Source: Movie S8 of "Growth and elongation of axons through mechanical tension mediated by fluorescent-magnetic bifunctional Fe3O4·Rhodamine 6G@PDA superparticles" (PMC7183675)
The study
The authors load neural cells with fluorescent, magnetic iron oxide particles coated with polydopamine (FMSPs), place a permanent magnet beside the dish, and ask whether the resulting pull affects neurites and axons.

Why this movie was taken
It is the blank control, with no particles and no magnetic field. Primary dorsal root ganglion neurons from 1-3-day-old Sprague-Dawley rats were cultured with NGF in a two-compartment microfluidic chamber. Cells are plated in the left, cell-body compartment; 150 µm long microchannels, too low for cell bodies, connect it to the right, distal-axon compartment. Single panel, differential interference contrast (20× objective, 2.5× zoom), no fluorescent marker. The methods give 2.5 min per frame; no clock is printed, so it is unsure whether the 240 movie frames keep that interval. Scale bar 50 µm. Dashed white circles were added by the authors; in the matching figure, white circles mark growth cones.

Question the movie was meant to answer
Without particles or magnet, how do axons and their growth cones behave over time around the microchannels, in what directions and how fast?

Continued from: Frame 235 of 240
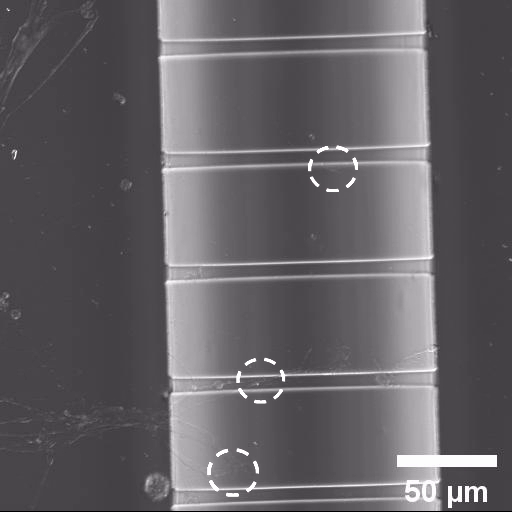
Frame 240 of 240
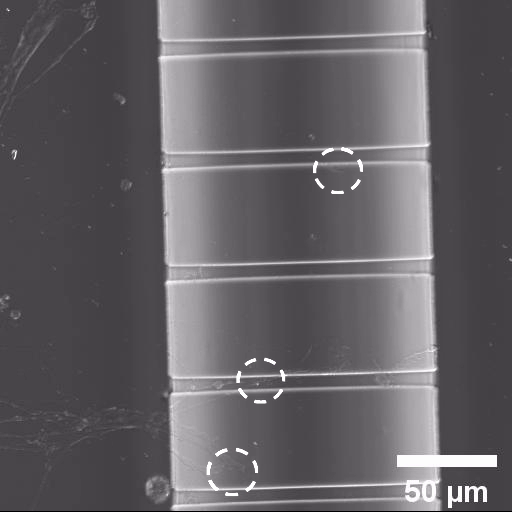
The newest marked axon shows little further advance as the movie ends. Its small flared tip shifts only 1–2 µm in the last 12 min (2.5 min per frame), staying beside the channel wall under the barrier, about 45 µm short of the distal compartment. The authors' circle stands still for the last three frames, so whether growth stopped suddenly or tailed off cannot be read from it. Adhesions probably still anchor the veil while less actin flow is turned into traction.

The unmarked axon's long strand still crosses the spot where the lower axon's tip lies, so that axon's final position is uncertain; its circle moves under 1 µm. The fan grows fainter and more frayed without advance, and the structure in its channel stays fixed. In the cell-body compartment, the flared patch and bundle resolve into sharper strands, through rearrangement or focus.

The axons in this control thus alternate between growth, pause and retraction with no shared or lasting direction. The marked tips reach roughly 50 µm/h, and unmarked neurites extend at least as fast.

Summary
Sensory axons advance when a growth cone's adhesions couple actin flow to traction (the molecular clutch, PMC4493769), and withdraw when contraction exceeds grip. At 2.5 min per frame the movie lasts about 10 h. The lower axon withdraws almost to the barrier edge by about 1.2 h, re-enters, then elongates at 40-55 µm/h (about 1.7-3 h), reaching roughly 63 µm beyond its start. From 3.5 h its bend is pulled straight and it retracts; it then loses about 44 µm in stop-start withdrawals and ends about 19 µm ahead of its start, with its final tip overlapped by another axon. A third axon, first marked at 3.5 h, gains about 79 µm distally and 77 µm sideways by the end, with slow and fast phases. Two unmarked axons also grow under the barrier (from about 6.1 h and 8.3 h). The spots marked in the original channel never move; only a small protrusion beside them comes and goes. The fan reshapes without clear advance, partly through focus. In the cell-body compartment, neurites lengthen, withdraw, bundle and separate, leaving a denser network. Probably local adhesion and cytoskeletal state set each tip's behaviour.

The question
The movie answers this partly. Axons alternate between growth, pause and retraction, with no shared or lasting direction. The lower tip grows distally and obliquely (frames 34-83), then retracts (84-240) at about 2-20 µm/h; the third moves distally and sideways, averaging about 17 µm/h net (84-240). Unmarked neurites extend at 35-70 µm/h. Opposite movements coincide (frames 1-13, 84-119, 200-223). Channels bias headings at most briefly, and tips repeatedly cross their walls. Only three structures are marked, and one is probably not a growing tip. The circles move in straight, constant-speed stretches, so they give net displacement but not moment-to-moment pace, and every rate scales with the uncertain frame interval.

One caveat bears on the control itself. The particle-loaded, no-magnet movie (Movie S6) appears to show the same stretch of barrier, with the same specks, fan and exit filament, and there the fan carries particle fluorescence. The two controls are then not independent cultures, and this unlabelled movie cannot show whether it was filmed before or after particles were added. One field cannot establish a population baseline.

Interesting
1. Axons travel beneath the barrier between channels (frames 53-83, 119-204, and unmarked ones at 147-162 and 200-240). Growth cones probably squeeze through a very thin gap, so the compartments may not be fully isolated. I am fairly sure of the location, less of the gap. Confocal imaging of labelled membranes and a dye-leak test would check both.

2. The lower axon's bend lifts out of the neighbouring channel within about 20 min (86-94) as retraction starts, while its growth cone is still spread. This suggests that adhesions under the shaft failed and stored tension was released, without collapse of the tip coming first. Moderately sure. Imaging a paxillin reporter, cutting the shaft by laser, or inhibiting myosin II with blebbistatin would test it.

3. Spreading and advance are poorly coupled: the fan stays broad without advancing, and the third axon's tip narrows as it speeds up (176-188), although a flared tip also moves fast near 235. In Aplysia neurons, larger growth cones go with slower neurite growth (PMC4870373). Weak clutch engagement in spread tips could explain this. Low confidence, because focus varies and the fan, uncircled by the authors, may not be a growth cone. Actin speckle imaging with adhesion markers would measure flow against grip.

